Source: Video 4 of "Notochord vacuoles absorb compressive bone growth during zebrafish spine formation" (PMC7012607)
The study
The notochord is a rod whose core is made of large vacuolated cells, each with a fluid-filled vacuole, a lysosome-related organelle that takes up most of the cell. The authors use live imaging and genetics in zebrafish to study how these vacuoles form and what they do when the spine develops. Part of the work concerns membrane traffic to the vacuole, comparing wild-type embryos with mutants for the kinase gene dstyk.

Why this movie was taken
It is a wild-type recording of vacuole formation. A living wild-type embryo, 48 hours post fertilization, is mounted in low-melt agarose and filmed by light sheet microscopy with a 20x water-immersion objective. Green is GFP-Rab32a, which labels vacuole membranes and vesicles; in the related figure it is driven in the notochord by nfatc:gal4. Single panel, one channel. No clock or scale bar is printed; the related figure uses stills from a light sheet movie of about 17 h, but the exact timing of this file is not stated.

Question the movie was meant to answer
How do GFP-Rab32a-labelled membranes in notochord cells behave over time as vacuoles form?

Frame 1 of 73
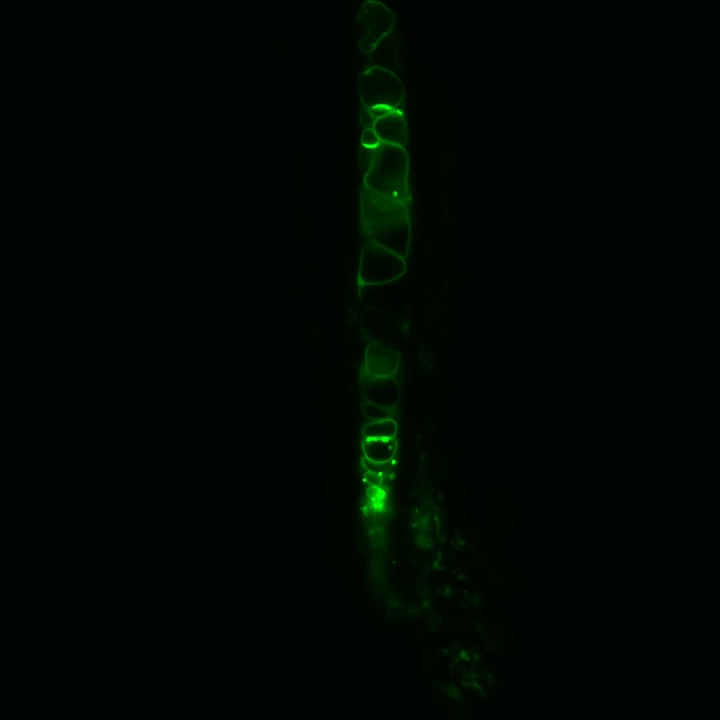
The notochord of this embryo works as a pressurised rod: each inner cell inflates one giant lysosome-related vacuole, and a surrounding sheath resists the swelling, making the axis stiff and, in other zebrafish work, helping it elongate. Vacuoles are thought to grow by fusion of membrane delivered from the late secretory and endosomal pathways, with ion and water uptake filling the lumen. GFP-Rab32a, a trafficking GTPase on lysosome-related organelles, marks both the vacuole membrane and the vesicles that may feed it, so the movie can ask how those membranes are rearranged as vacuoles form.

At the start, cells at different stages lie along one rod. In the stretch farther from the apparent tail tip, vacuoles already span much of the notochord's width, their thin Rab32a-positive membranes enclosing dark lumens and pressed against neighbours. Smaller vacuoles are wedged between them, some with a thick crescent of Rab32a on one side, perhaps packed vesicles or folded membrane. Toward the tail, vacuoles shrink to short, stacked compartments, ending in a dense cluster of puncta, probably younger cells still assembling theirs, consistent with known anterior-to-posterior maturation. Dim gaps probably reflect mosaic Gal4 expression or cells outside the light sheet, rather than missing vacuoles.

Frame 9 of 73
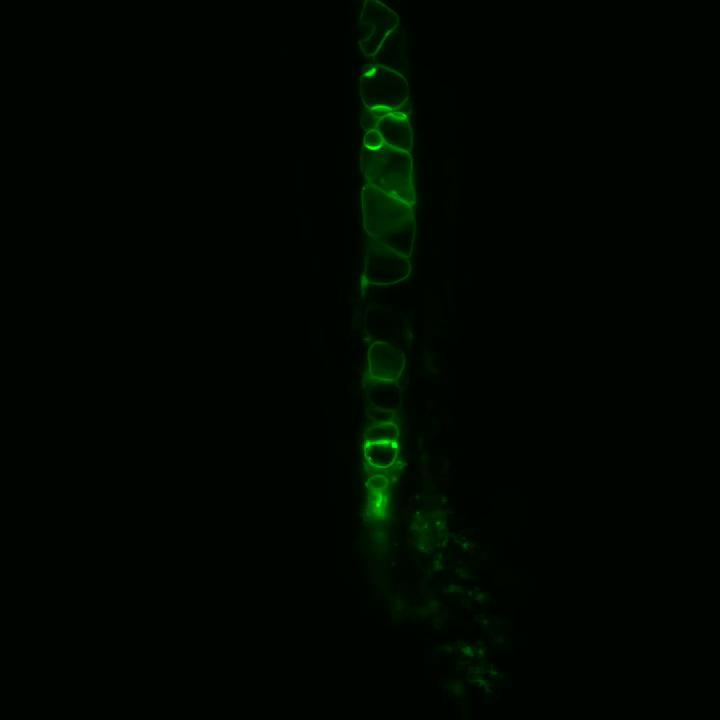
The cells nearest the tail are redistributing their Rab32a-positive membrane faster than they enlarge their vacuoles, so traffic and sorting outpace net swelling here. In the cell with the thick plate between two stacked vacuoles, the plate breaks into clumps, puncta appear along the vacuole's edge, and the label then regathers as a thinner band with a bright clump at one corner. Below it, the small vacuole loses its attached puncta and becomes a smoother, slightly broader oval. That would fit vesicles fusing into its membrane, but they could also have moved away or out of the light sheet, and no fusion is resolved. The dense tailward cluster becomes an elongated mass with a bright inner streak, but this end also blurs, so much of the change may be the youngest cells slipping out of focus rather than membrane being rearranged.

The larger, more mature vacuoles keep their packing, yet a patch strengthens on one vacuole's headward side while a neighbouring crescent thins. The optical section is shifting here too: one large vacuole gains a crisp outline, and the bright punctum beside its headward boundary, present from the start, dims.

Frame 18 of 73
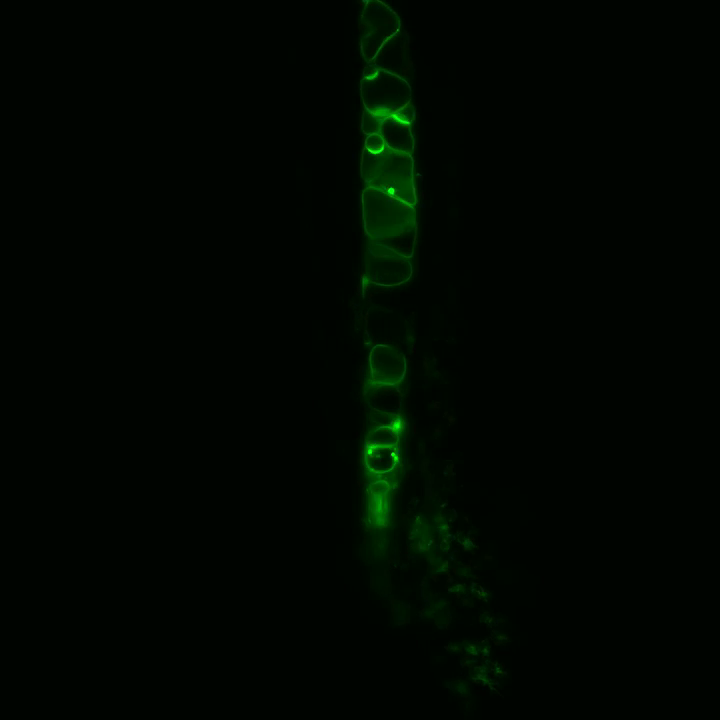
The cells nearest the tail keep repartitioning Rab32a-positive membrane while their vacuoles gain little size. The thick plate between the two stacked vacuoles breaks up again: clumps first spread around the tailward vacuole's rim, then the plate remains as a thinner band with a few large puncta on both flanks. A new bright clump also appears at the neighbouring vacuole's headward corner, beside a flattened vacuole whose thin dark lumen is no longer distinct, so some membrane may have gathered there, though arrival from another plane is equally possible. This repeated break-up suggests a mobile store rather than one-way delivery, and no fusion is resolved.

The smallest vacuole still carries a side punctum midway through, so its earlier clearing was not lasting. Behind it, the bright inner streak fades into faint parallel strands, with no clear new lumen.

Among mature cells, the punctum beside the boundary between two large vacuoles returns to full brightness after its dip. It is probably a long-lived late endosomal or lysosome-related body that had briefly left the light sheet. Vacuole packing and several crescents persist, so these stores turn over slowly.

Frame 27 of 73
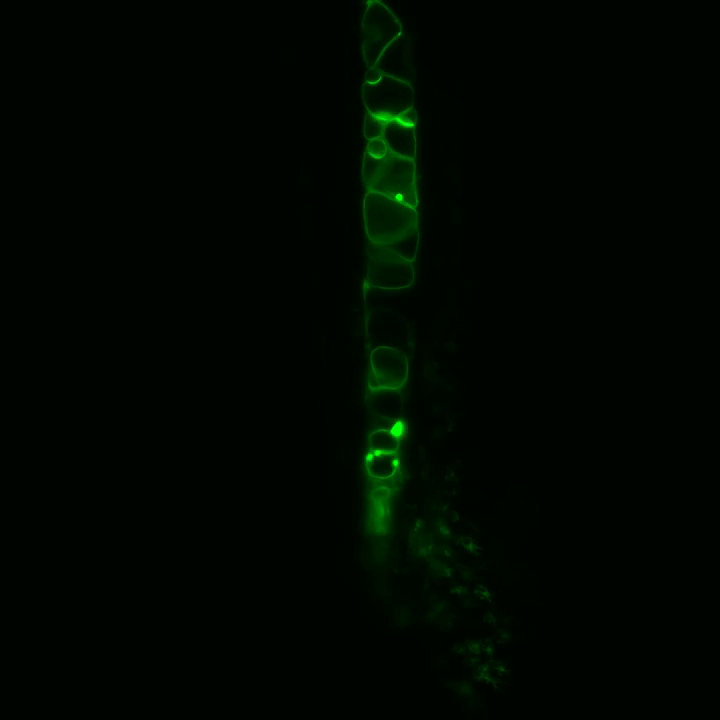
The cells nearest the tail are now concentrating Rab32a-positive membrane at one site while their vacuoles stay nearly the same size. The clump at the headward small vacuole's corner swells into a large, intense wedge, mostly during the middle of the interval, then holds. Probably late endosomal or lysosome-related membrane is gathering there, though a body moving into the light sheet could look similar. In the tailward vacuole, puncta leave one flank, appear over the lumen and along the lower rim, then give way to three large rim puncta. Those over the lumen may be inside it or on membrane above or below the optical section. The plate stays continuous, so these puncta can rearrange without its breaking up. The intermediate vacuole just tailward of the dim gap shows a second, oblique wall at one tailward corner, either an inward fold or a small compartment beside it.

Among mature cells, a small round vacuole loses most of its crescent and approaches an even ring; label spreading, turnover or rotation could explain this. The bright boundary punctum slides along the membrane, consistent with a mobile but tethered organelle.

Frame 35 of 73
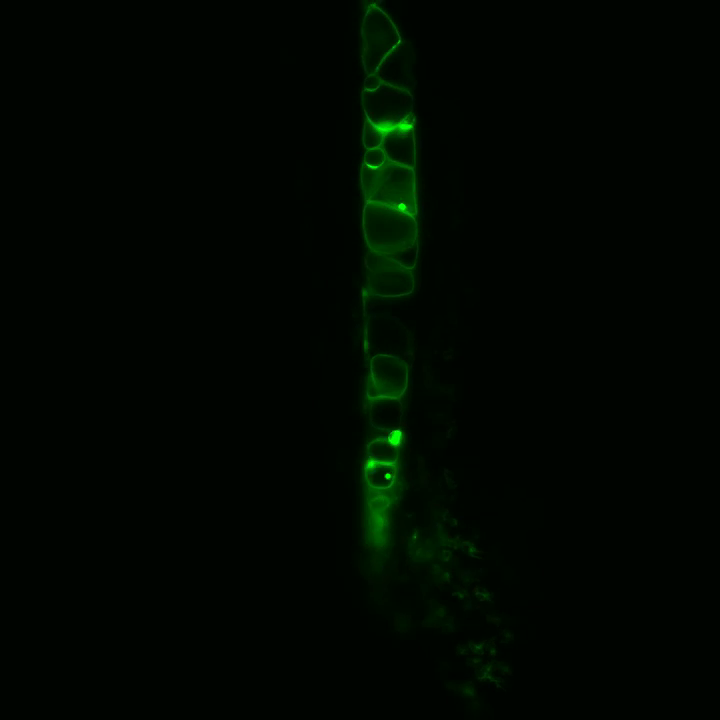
The cells nearest the tail keep moving Rab32a-positive membrane between compact bodies and the vacuole rim without clearly enlarging their vacuoles. In the tailward vacuole, the three large rim puncta give way early to a single punctum over the lumen, while the plate becomes a smoother band. Later a clump re-forms at one end of the plate, and the punctum sits farther tailward, detached from the outlined rim. It may be a body inside the vacuole, or one on membrane just above or below the section. The adjoining intense wedge develops a dark, rimmed pocket late on, perhaps a small lumen within or beside the clustered membrane.

Among mature cells, the small round vacuole regains a crescent on its tailward side after passing through an almost even ring. A mobile membrane domain, or the vacuole rotating through the light sheet, fits this better than loss of the membrane. Nearer the head, a second small compartment, wedged against a large vacuole, loses the crescent on its contact with that vacuole but keeps a thin wall there. The boundary punctum persists, consistent with tethering.

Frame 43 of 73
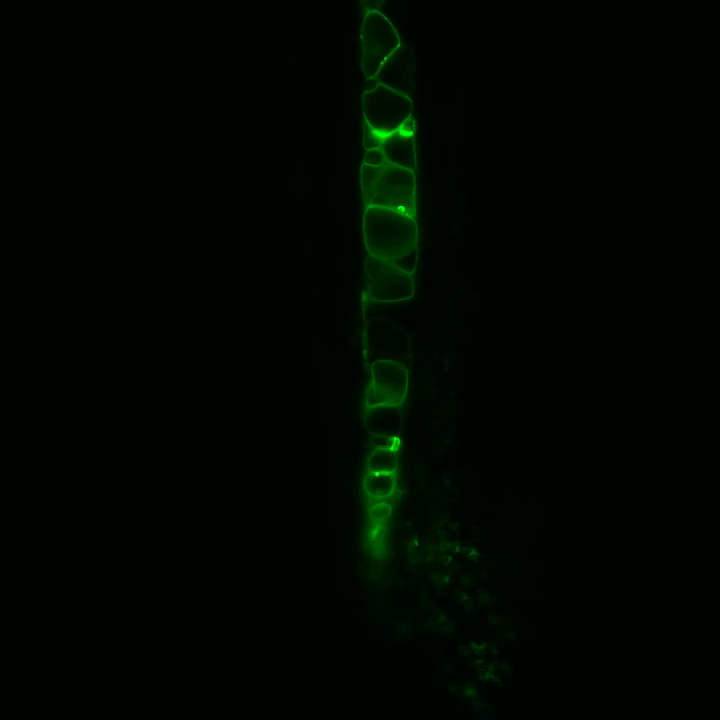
The cells nearest the tail are losing or dispersing a dense Rab32a-positive store, while their vacuoles broaden only slightly. The intense wedge narrows and dims by mid-interval and then becomes a dim-centred, bright-rimmed body. The dark slit that reappears beside it is probably the flattened vacuole seen there at the start rather than a new lumen. Clustered membrane may be spreading into a hollow compartment or into that vacuole, although a different slice through a folded body could look similar.

In the tailward vacuole, the punctum over the lumen and the clump at the plate's end disappear early. A small punctum settles against the plate, while a patch on the opposite rim appears and then fades, so membrane again seems to be redistributed; no fusion is resolved. The smallest vacuole's outline sharpens, and a streak returns behind it.

Among mature cells, the small round vacuole loses its crescent again but keeps a thin, complete tailward wall against the compartment below. The persistent boundary punctum now looks partly hollow, probably a membrane-bounded body rather than a solid aggregate.

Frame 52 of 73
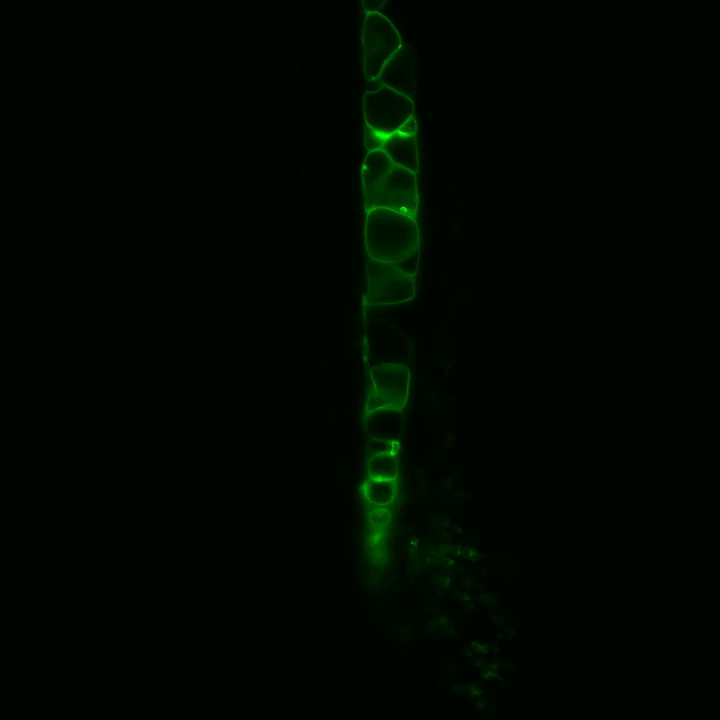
One mature cell appears to fuse two vacuoles, delivering a whole small vacuole's membrane and contents at once. The small round vacuole, still a closed ring early in the interval, loses its tailward wall between one recorded image and the next, and the wall does not return. Its headward membrane becomes an arch over one continuous dark lumen, joined to the compartment it had been pressed against. The hazy, oblique boundary between that compartment and the vacuole beside it was there long before and remains, so the membrane that vanished is the one between the two that merged. Neighbouring cells keep their outlines, which argues against a shift in the light sheet, although the opening step is not resolved. A bright Rab32a-positive punctum now sits where the former wall met the vacuole's flank, perhaps leftover wall membrane.

Tailward, the cells are still mainly shuffling membrane. The plate contracts to a clump and then thickens again, a large corner punctum comes and goes, and a patch appears on the tailward vacuole's outer flank and lasts. The bright-rimmed body stays hollow but keeps dimming and does not expand, so it gives no sign of inflating.

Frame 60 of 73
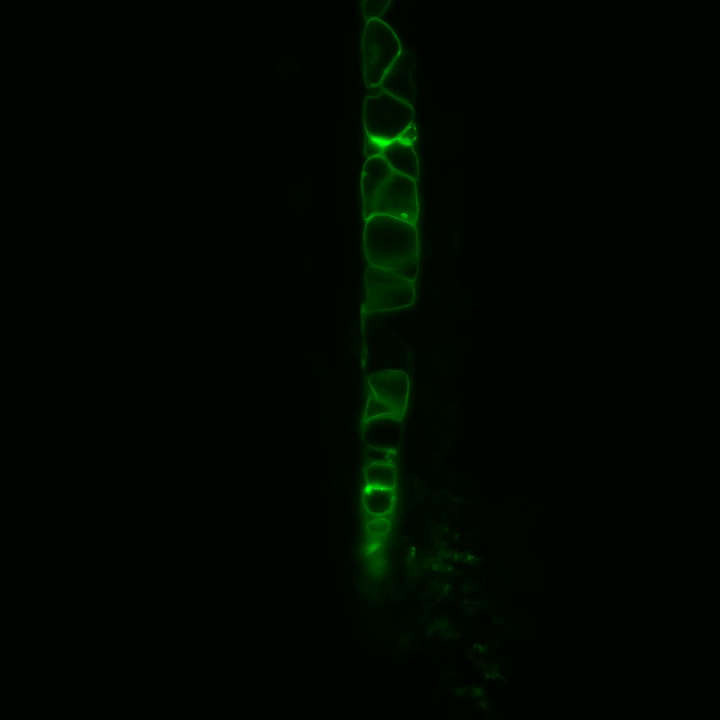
The merged vacuole in the mature cell remains a single compartment, which strengthens the fusion reading. No wall re-forms under the arch, the lumen stays evenly dark across the former boundary, and the narrow neck rounds out into a smoother, longer profile, as expected when two membranes become one surface under pressure. The hazy, oblique band beside it persists as the boundary with the neighbouring vacuole. The punctum at the former junction dims to about the level of the rim, consistent with leftover wall membrane being absorbed, though it could also be leaving the section. The older boundary punctum fades too.

Tailward, the patch on the vacuole's outer flank gives way to an intense corner clump, which then becomes continuous with the plate, suggesting that the store feeds along the rim. The hollow, bright-rimmed body breaks into small, fainter puncta and is nearly gone, so it was not an inflating vacuole; its membrane has dispersed or left the plane. The smallest vacuole, by contrast, gains a sharper and slightly wider ring, consistent with modest growth.

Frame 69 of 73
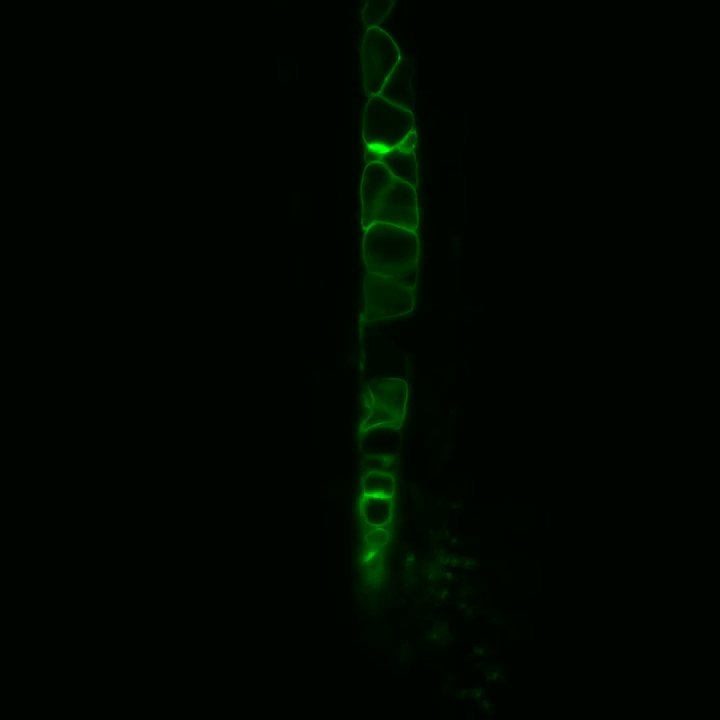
The cell with the tailward vacuole is again exchanging Rab32a-positive membrane between a compact body and its plate. The corner clump rounds up beside the plate, projecting over the vacuole's edge by mid-interval, and is gone at the end, when the plate is a bright, even band. It may have flattened or merged into the plate, but it could also have left the section. The vacuole barely grows, so this looks like recycling of a store rather than net expansion.

Among mature cells, the merged vacuole stays open under its arch, and both its junction punctum and the older boundary punctum are gone by the end, through absorption or a slight change of plane. Nearer the head, the small compartment wedged against a large vacuole, already a thin lens, loses its dividing wall in the last image. It may have fused, as the round vacuole did after losing its crescent, or simply have flattened out of the section. The most intense crescent stays, while its neighbour's thins, so stores turn over independently. In the intermediate vacuole tailward of the gap, the folded flank buckles farther inward, probably as neighbouring compartments press on it.

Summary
Notochord cells stiffen the axis by inflating vacuoles against one another and a surrounding sheath; in other work, vacuole formation depends on post-Golgi late endosomal traffic regulated by Rab32a (PMC6981171). Frame numbers are the only times available, and the 73 frames hold only 17 distinct images, so fast steps fall between images.

At frame 1, large Rab32a-bounded vacuoles lie headward, with smaller stacked ones and dense puncta tailward. The main event is in a mature cell: a small round vacuole, closed through frame 43, loses the wall against its neighbour by frame 48 and stays open to the end, best read as fusion. A smaller wedged compartment nearer the head flattens and loses its wall by frame 69, possibly in the same way. Tailward cells repeatedly redistributed membrane: a plate broke up and re-formed (1–18), a wedge swelled (18–30), turned hollow (43) and dispersed (by 60), and a corner clump joined or left the plate (61–69).

Growth was gradual. The vacuole just tailward of the dim gap lengthened by about 30%, with a fold or corner compartment from about frame 22. The smallest vacuole's ring widened slightly, and the vacuole beside the plate became longer but narrower. Mature cells kept their combined length but repacked.

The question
Rab32a-labelled membranes form continuous vacuole boundaries as well as mobile puncta, plates and crescents. Frames 43, 48 and 69 show one whole vacuole merging into a larger one: the dividing wall drops to lumen brightness in one step, while the oblique boundary with the next vacuole, visible since the early frames, remains. Fusion of large compartments is therefore one route of vacuole enlargement here. In the dstyk-mutant movie from the same series, clusters of small vacuoles stay largely separate side by side, as expected if such fusion is impaired.

Small-vesicle delivery is compatible with the moving puncta (frames 1, 18, 35) but is not resolved, and one optical section cannot separate it from movement out of plane. The tail end blurs early, so the birth of a vacuole is not clearly captured.

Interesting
1. Two small vacuoles each carried a Rab32a crescent facing the larger vacuole, lost it, and later lost the dividing wall (crescents gone by frames 43 and 39; walls by 48 and 69). Another crescent persisted throughout. The crescent may mark a contact being prepared for fusion. Confidence is high for the first wall loss, low to moderate for the second and for the link. Photoconverting a crescent, with a lumen dye to detect content mixing, would test it.

2. Lengthening appears regional. From the vacuole tailward of the gap to the plate, the notochord stretch lengthens by about a fifth, while the mature headward stack hardly changes. That fits the anterior-to-posterior progress of vacuolation known from other work (PMC8327291). Confidence is moderate, since tilt could contribute. Volumetric tracking with a sheath marker, then local vacuole ablation, would test it.

3. The enlarging vacuole carries an inward fold or corner compartment (frames 22–69). It could be reserve membrane outpacing fluid filling, pressure from a neighbour, or a vacuole yet to fuse. Confidence is low to moderate. Three-dimensional imaging with a lumen dye, or altering ion transport, could distinguish these.

